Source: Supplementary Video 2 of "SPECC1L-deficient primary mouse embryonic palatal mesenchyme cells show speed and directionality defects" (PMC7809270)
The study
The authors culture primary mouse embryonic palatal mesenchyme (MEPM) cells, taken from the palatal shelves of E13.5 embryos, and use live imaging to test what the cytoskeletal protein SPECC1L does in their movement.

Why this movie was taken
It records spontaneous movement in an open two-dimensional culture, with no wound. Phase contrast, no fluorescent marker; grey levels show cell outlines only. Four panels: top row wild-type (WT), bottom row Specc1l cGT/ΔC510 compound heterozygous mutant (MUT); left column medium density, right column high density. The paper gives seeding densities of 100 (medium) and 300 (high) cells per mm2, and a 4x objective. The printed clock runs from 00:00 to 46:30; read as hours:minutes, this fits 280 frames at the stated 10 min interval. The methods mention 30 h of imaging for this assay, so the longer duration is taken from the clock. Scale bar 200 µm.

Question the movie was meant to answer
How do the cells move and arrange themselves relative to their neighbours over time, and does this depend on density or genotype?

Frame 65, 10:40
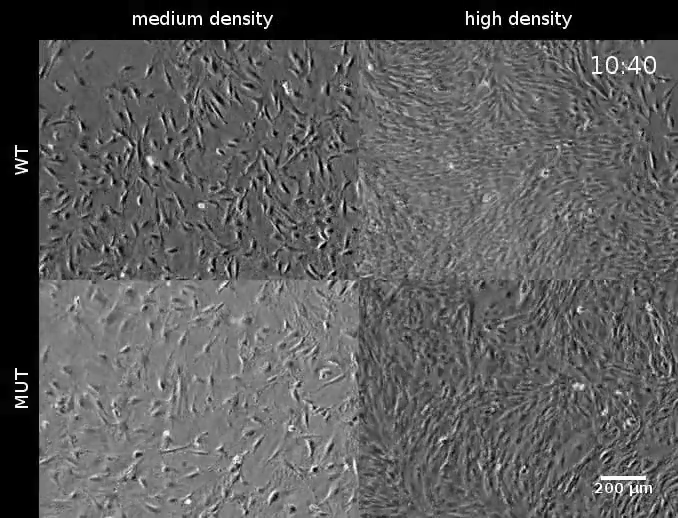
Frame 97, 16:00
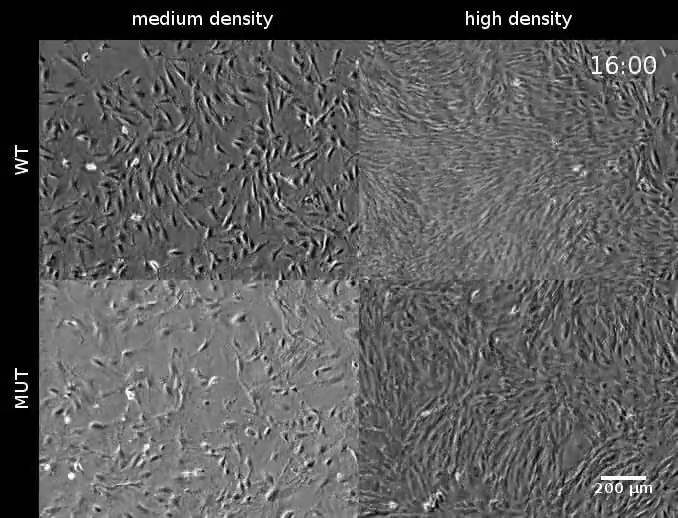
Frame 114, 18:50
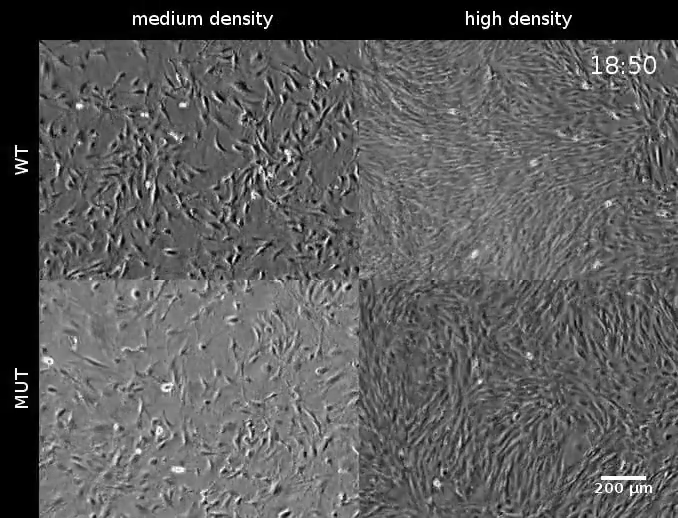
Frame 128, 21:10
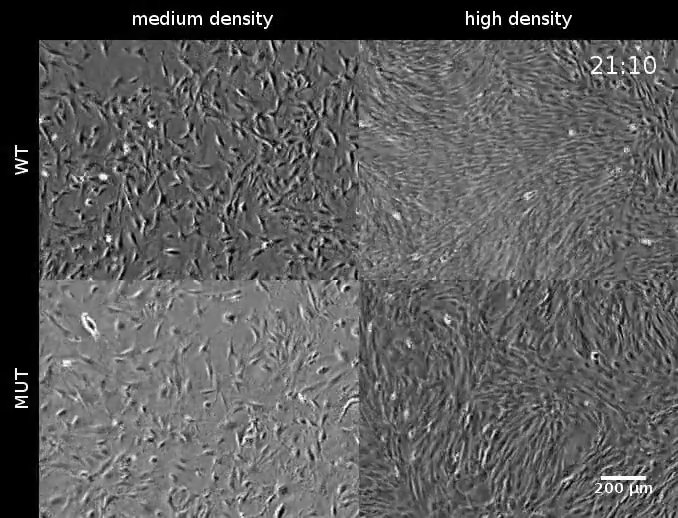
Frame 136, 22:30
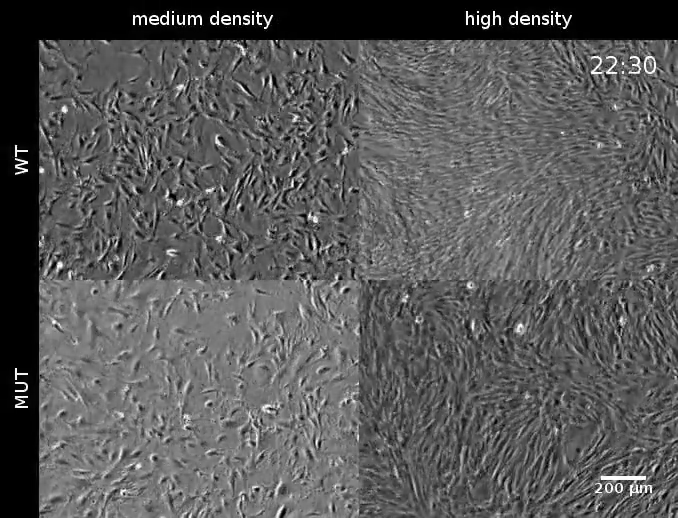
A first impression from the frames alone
Range of alignment grows in dense WT but not in dense mutant. Frames show dense WT going from mixed domains to long curved swaths converging on the steep side bundle. The mutant starts with a broad fan and later shows several differently oriented swaths. The earlier measurement (axis correlation at about 200 µm rising from 0.2 to 0.5 in WT, staying near 0.4 in mutant) points the same way. Inference: mutant cells can align with neighbours but may fail to coarsen that order, a subtler defect than loss of motility or contact guidance. There is one field per genotype, with different starting patterns and a WT open side, so genotype is not established.

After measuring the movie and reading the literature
Dense mutant cells also align, but less far
In one filmed crowded culture of each kind, both normal and mutant palate cells lined up over growing distances, the mutant later and less far, a genotype difference that the authors' own movie caption already states.

What cannot be tested comes first. The movie has one dense field per genotype, no nuclei to count, different starting densities and no rescue. Whether genotype causes any difference is therefore open.

Palatal mesenchyme cells are spindle shaped, and crowded spindle cells tend to lie parallel (established). The first reader proposed that this order spreads in dense wild-type culture but not in dense mutant culture.

The first half holds for the one wild-type field. Agreement between cell axes 200 um apart rises from 0.12 to 0.47, and from 0.11 to 0.54 without the strip beside the open side. All four blocks gain and defects fall from 40 to 5 per mm2.

The second half does not hold as written. The one mutant field also gains long-range order: raw 0.27 to 0.43, mean-subtracted 0.06 to 0.27, shading-corrected 0.11 to 0.33. Its blocks gain in four of four cases at four of five correction strengths and in three of four at the strongest. It looked flat because relief shading inflated its early value. Simulated random rods with such relief give a false correlation of 0.23, close to 0.21 in the wild-type medium panel. The dense wild-type panel lacks that relief, so raw values cannot be compared across panels and no single correction is fair.

What remains is a delay. From similar mean-subtracted starts, wild type passes 0.22 at 17 h and mutant at 42 h. The average slopes differ less, 0.057 against 0.044 per 10 h. Short-range order and local motion are similar. A coarsening defect would fit. So would density: the wild-type field is denser by texture. At equal texture, two bright-peak measures show no consistent difference; a dark-peak measure keeps wild type higher; a fourth offers no overlap. The test does not settle the matter.

Neither other movie can repeat it. Both medium-density panels lack the rise.

The paper already states the core result. Its movie legend says order is more robust at high density and in wild type. Fig. 7 shows shorter velocity correlation in dense mutants, four fields each, and Fig. S3 a similar tendency in knockdown U2OS cells. Fig. 6c points the other way for embryos: nuclear order does not differ significantly. A time course of axis correlation is not shown. I score this as an ordinary effect reported in the source, with one correction: the filmed mutant field was later and less ordered, not stalled.

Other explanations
1. Density head start (about 0.45). WT starts and stays denser by texture peaks (822 v 715 at start, 1017 v 845 per mm2 at end). Matched on texture, mean-subtracted C200, WT v mutant: bright peaks at scale 1.0, 0.10 v 0.13, 0.10 v 0.14, 0.13 v 0.20, 0.16 v 0.18 (mutant not lower); scale 0.8, 0.10 v 0.04, 0.11 v 0.10, 0.16 v 0.18, 0.18 v 0.18 (mixed). Against the rival: dark peaks, 0.15 v 0.08, 0.18 v 0.13, 0.24 v 0.20 (WT higher throughout). At scale 1.3 the fields never overlap, so no match exists. Peaks are not nuclear counts, depend on relief and packing, and matches pair early WT with late mutant.
2. Relief shading. Shown to inflate the mutant's early correlation; probability that it explains 'stays flat' 0.85. It does not explain the time trends: gradient ratio is steady in WT medium (1.91, 1.95) and dense mutant (1.97, 1.90).
3. Filling edge imposes WT order. The rise is larger without the edge strip, so mostly rejected; a longer-range pull cannot be excluded.
4. Field-to-field chance. Not excluded at one field per genotype; mutant blocks end between 0.07 and 0.60.
5. Slower mutant motion. Not supported: similar speeds here and in Fig. 5d,e.

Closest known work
PMC7809270 (source; opened and read) is nearest: same cells and genotypes, legend states weaker order in mutant, velocity correlation shorter. Left as new: only a time course of cell-axis correlation for one field per genotype, showing the mutant also rises, and the relief artefact.
PMC10372565 (opened, selected passages): fibroblast monolayers with local nematic order and defects, guided by ridges, no SPECC1L; it cites Duclos et al. 2014 on nematic order of confined spindle cells (not opened).
PMC12873473 (opened, word search): SPECC1L in neural crest; no alignment or streaming measure in passages returned.
PMC11459176 (search abstract only): model of friction and motility setting nematic order; no mutant.
PMC8478414 (search abstract only): radial alignment of confined fibroblasts lost when contractility or adhesion is reduced.
PMC4726231 (search abstract only): SPECC1L loss increases adherens-junction stability; no alignment measure seen.

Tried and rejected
Frozen or spliced frames: none frozen; one jump shared by all panels after frame 250, and low early frame differences in up to three panels, do not match the trends. Edge exclusion did not remove the WT rise. One shading correction for all panels rejected: it raises dense-WT mean order to 0.67-0.75, and the gap's size depends on the weight. Synthetic rods validated the measure (0.59 at 200 um for large domains). My first crossing times, about 15 and 38 h, came from sparse sampling; the full curve gives 17 and 42 h. My first density match used one texture measure; with four, two bright-peak ones show no consistent difference, one dark-peak one keeps WT higher, one has no overlap. Raw defect counts replaced by corrected ones.

